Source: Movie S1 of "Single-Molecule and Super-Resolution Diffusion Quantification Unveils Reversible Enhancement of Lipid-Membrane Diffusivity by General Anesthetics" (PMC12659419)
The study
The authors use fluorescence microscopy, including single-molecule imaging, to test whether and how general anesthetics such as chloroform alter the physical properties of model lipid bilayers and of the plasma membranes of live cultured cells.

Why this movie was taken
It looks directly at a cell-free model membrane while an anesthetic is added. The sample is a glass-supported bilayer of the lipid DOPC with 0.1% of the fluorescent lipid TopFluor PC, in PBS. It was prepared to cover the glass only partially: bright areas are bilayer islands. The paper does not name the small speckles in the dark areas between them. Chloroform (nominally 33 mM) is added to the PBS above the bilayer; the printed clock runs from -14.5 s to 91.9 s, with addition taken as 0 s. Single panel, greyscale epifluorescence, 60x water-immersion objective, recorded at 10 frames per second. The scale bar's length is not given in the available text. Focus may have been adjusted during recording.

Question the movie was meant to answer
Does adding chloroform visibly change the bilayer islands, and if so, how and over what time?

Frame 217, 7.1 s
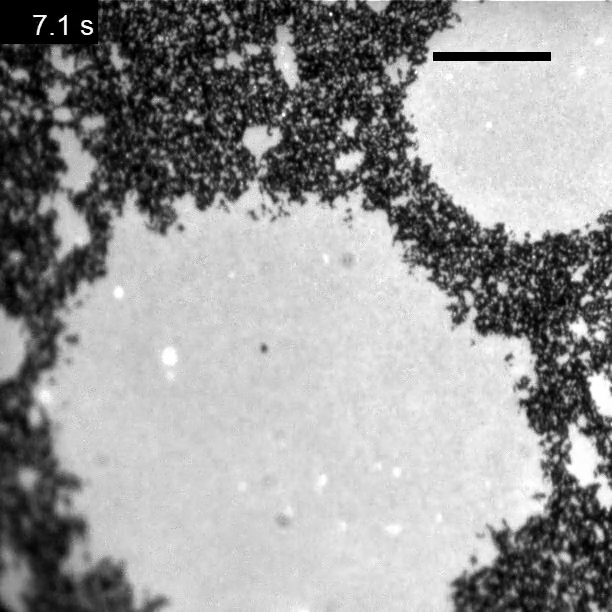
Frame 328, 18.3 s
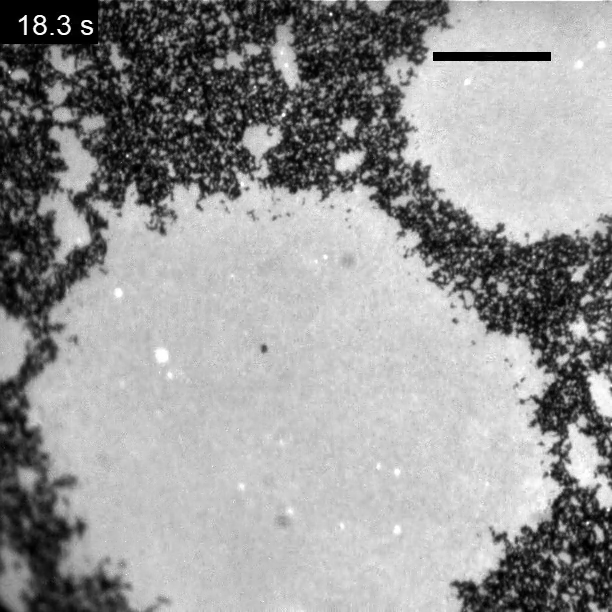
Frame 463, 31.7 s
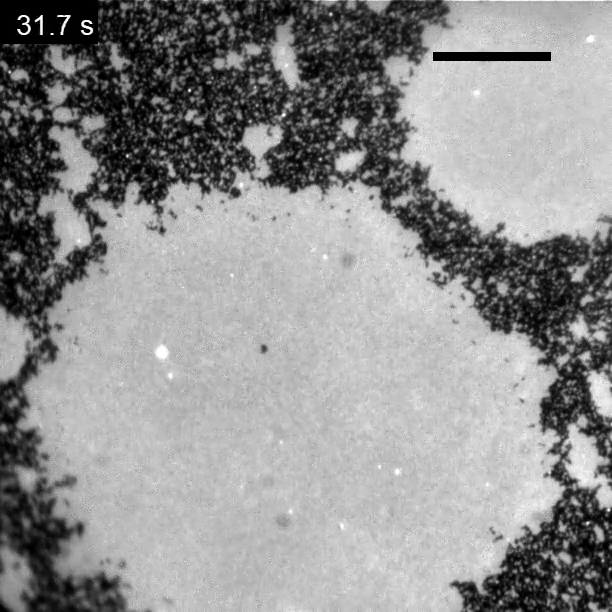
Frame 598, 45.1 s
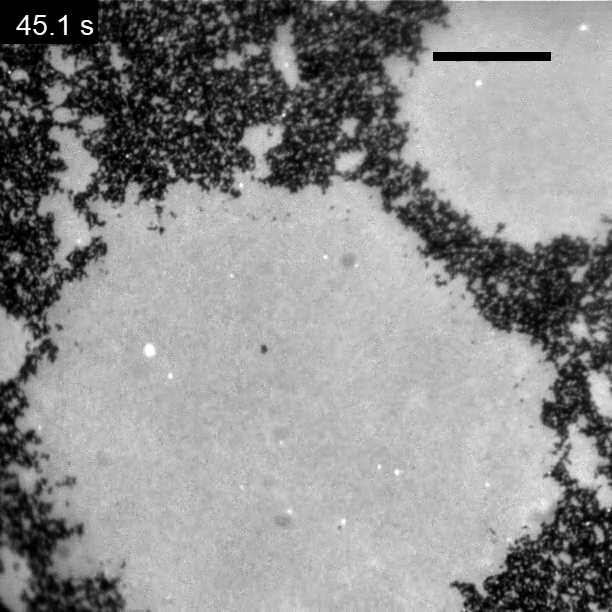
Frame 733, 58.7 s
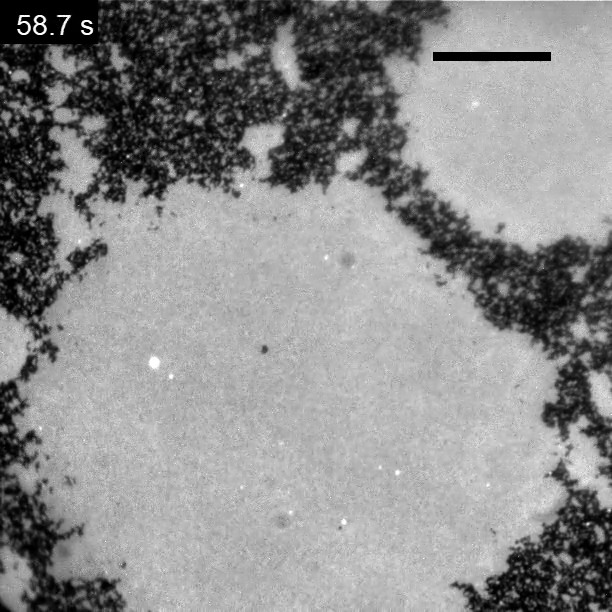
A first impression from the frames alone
The two separate islands stall and restart together. Frames: growth nearly stops in both islands from about 24 to 34 s, then resumes more slowly in both; an earlier slowing near 7-12 s is also shared. No continuous membrane joins them in view. Inference: a shared variable is stepping, such as chloroform at the glass arriving in pulses as it mixes. Less trivial options are a two-stage membrane response (fast insertion, then slow leaflet equilibration, water-film drainage or stronger adhesion).

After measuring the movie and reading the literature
Separate membrane islands pause and regrow nearly together
After chloroform is added, separate lipid-membrane islands on glass spread in the same uneven rhythm, fast, slow, fast, nearly stopped, then slowly again, probably because the chloroform reached them unevenly while the dish was mixing, although chloroform itself was not measured.

The cause of this rhythm could not be tested: chloroform at the glass was not measured, no island movie was repeated, and my flow gauge failed. What follows is a solid observation with an inferred cause.

Chloroform makes these lipid islands spread, and the first reader saw two islands with no visible link slow and speed up on one schedule. The pixels agree for 2 of 2 islands. The large one advances at 1.05, 0.44, 0.83, 0.01 and 0.16 px/s over 2-7, 8-12, 13-19, 24-34 and 36-46 s, the small one at 0.69, 0.31, 0.53, 0.07 and 0.15. The early slowing is in 16 of 16 edge sectors and 17 of 17 smaller patches. The late pause with regrowth is in 14 of 16 sectors but only 10 of 17 patches, so the slowing is general and the restart less so. The small island never fully stops and restarts about 2 s earlier. With the overall decay removed the two rate curves still correlate at 0.90, best at 0.2 s lag, against at most 0.24 for non-zero circular shifts of 5 s or more.

It is not a measuring fault: four thresholds agree, blurring shifts the edge by under a pixel, and interior brightness, which needs no edge, slows in step, though its late restart is slight in the small island.

Local snagging cannot time so many patches alike, so a shared cause is well supported. Uneven delivery is the ordinary candidate. Half the medium is swapped and a coverslip then laid on the chamber, and the authors state that the addition generated flow in the companion experiment. A background and focus disturbance falls at 15-18 s, within the second burst. Against this, the burst had already begun, and nothing was resolved at the final restart. An intrinsic staged membrane response remains possible, since identical islands would share a clock. It would need two slowdowns and two restarts, and the companion movie of a full bilayer shows a steadily slowing course instead, with a different readout.

The paper already plots the pause: Figure 3C shows the shoulder, flat stretch and restart for the whole field, and Figure S7B flattens at a similar time. Passages read report only stabilisation in about a minute. Left as new is that separate islands share the shape. No equivalent was found in ten searches. The fine time course should not be read as membrane kinetics without constant perfusion.

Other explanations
1. Intrinsic multi-stage membrane response (uptake, then leaflet or water-film relaxation or adhesion): about 0.17. For: the same lipid and glass would give every patch the same clock, so synchrony does not exclude it. Against: needs two slowdowns and two re-accelerations (minima 8-9 and 27-28 s); Movie S2 shows neither; diffusivity recovers within one 10 s point on wash-out. Not excluded.
2. Local edge pinning on the speckled gap as cause of the shared pause: under 0.03. 16 of 16 sectors and 17 of 17 patches slow in the same windows. It, or merging, may explain patches that do not regrow.
3. Focus, threshold, bleaching or splicing artefact: about 0.03. Four thresholds agree, blur effect under 1 px, no duplicated frames. Defocus does affect the right-hand patches.
4. Another shared physical cause (temperature, flow shear, coverslip flexing): about 0.07; not measured. Focus tilt did change during the movie.
5. Hidden lipid links or lipid from the gap speckles: not testable here; no obvious reason for a common clock.

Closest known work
Nearest, opened: PMC12659419 (the source). Same recording and same pause, plotted as whole-field coverage. What remains new is only that the shape is shared by separate islands and patches, with counts and lag.
PMC11869362 (passages opened): lateral spreading of supported bilayers on silica by vesicle merging; no drug, no shared pause in passages read. PMC9097520 (passages opened): supported patches and edge behaviour; no chloroform growth. PMC3534722 (passages opened): simulations of chloroform in membranes; no spreading kinetics. The ibuprofen expansion and tubule work cited by the source was not found in the open collection and not read. Ten searches in all; no report of a synchronous pause found, in a search limited to titles and abstracts.

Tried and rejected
Connected-component areas jump when patches merge, so fixed bands around starting edges were used. Bright-vesicle tracking as a flow gauge failed, the tracker jumping or sticking at the window edge, so there is no flow evidence from this movie. Apparent focus steps at 10.5 and 35.5 s near the restarts were not significant when tested, so no operator event is claimed there. The raw rate correlation r=0.97 was replaced by the detrended one, since a shared decline inflates it. The script's 12 of 17 patches was lowered to 10 of 17 because two were shrinking. Bright-spot count in the big island stayed at 14-17 from 12 to 80 s, no sign of lipid stored in new protrusions, but the detector was not validated. Faster early advance of the larger island was not read as a size effect because the small island is cropped.

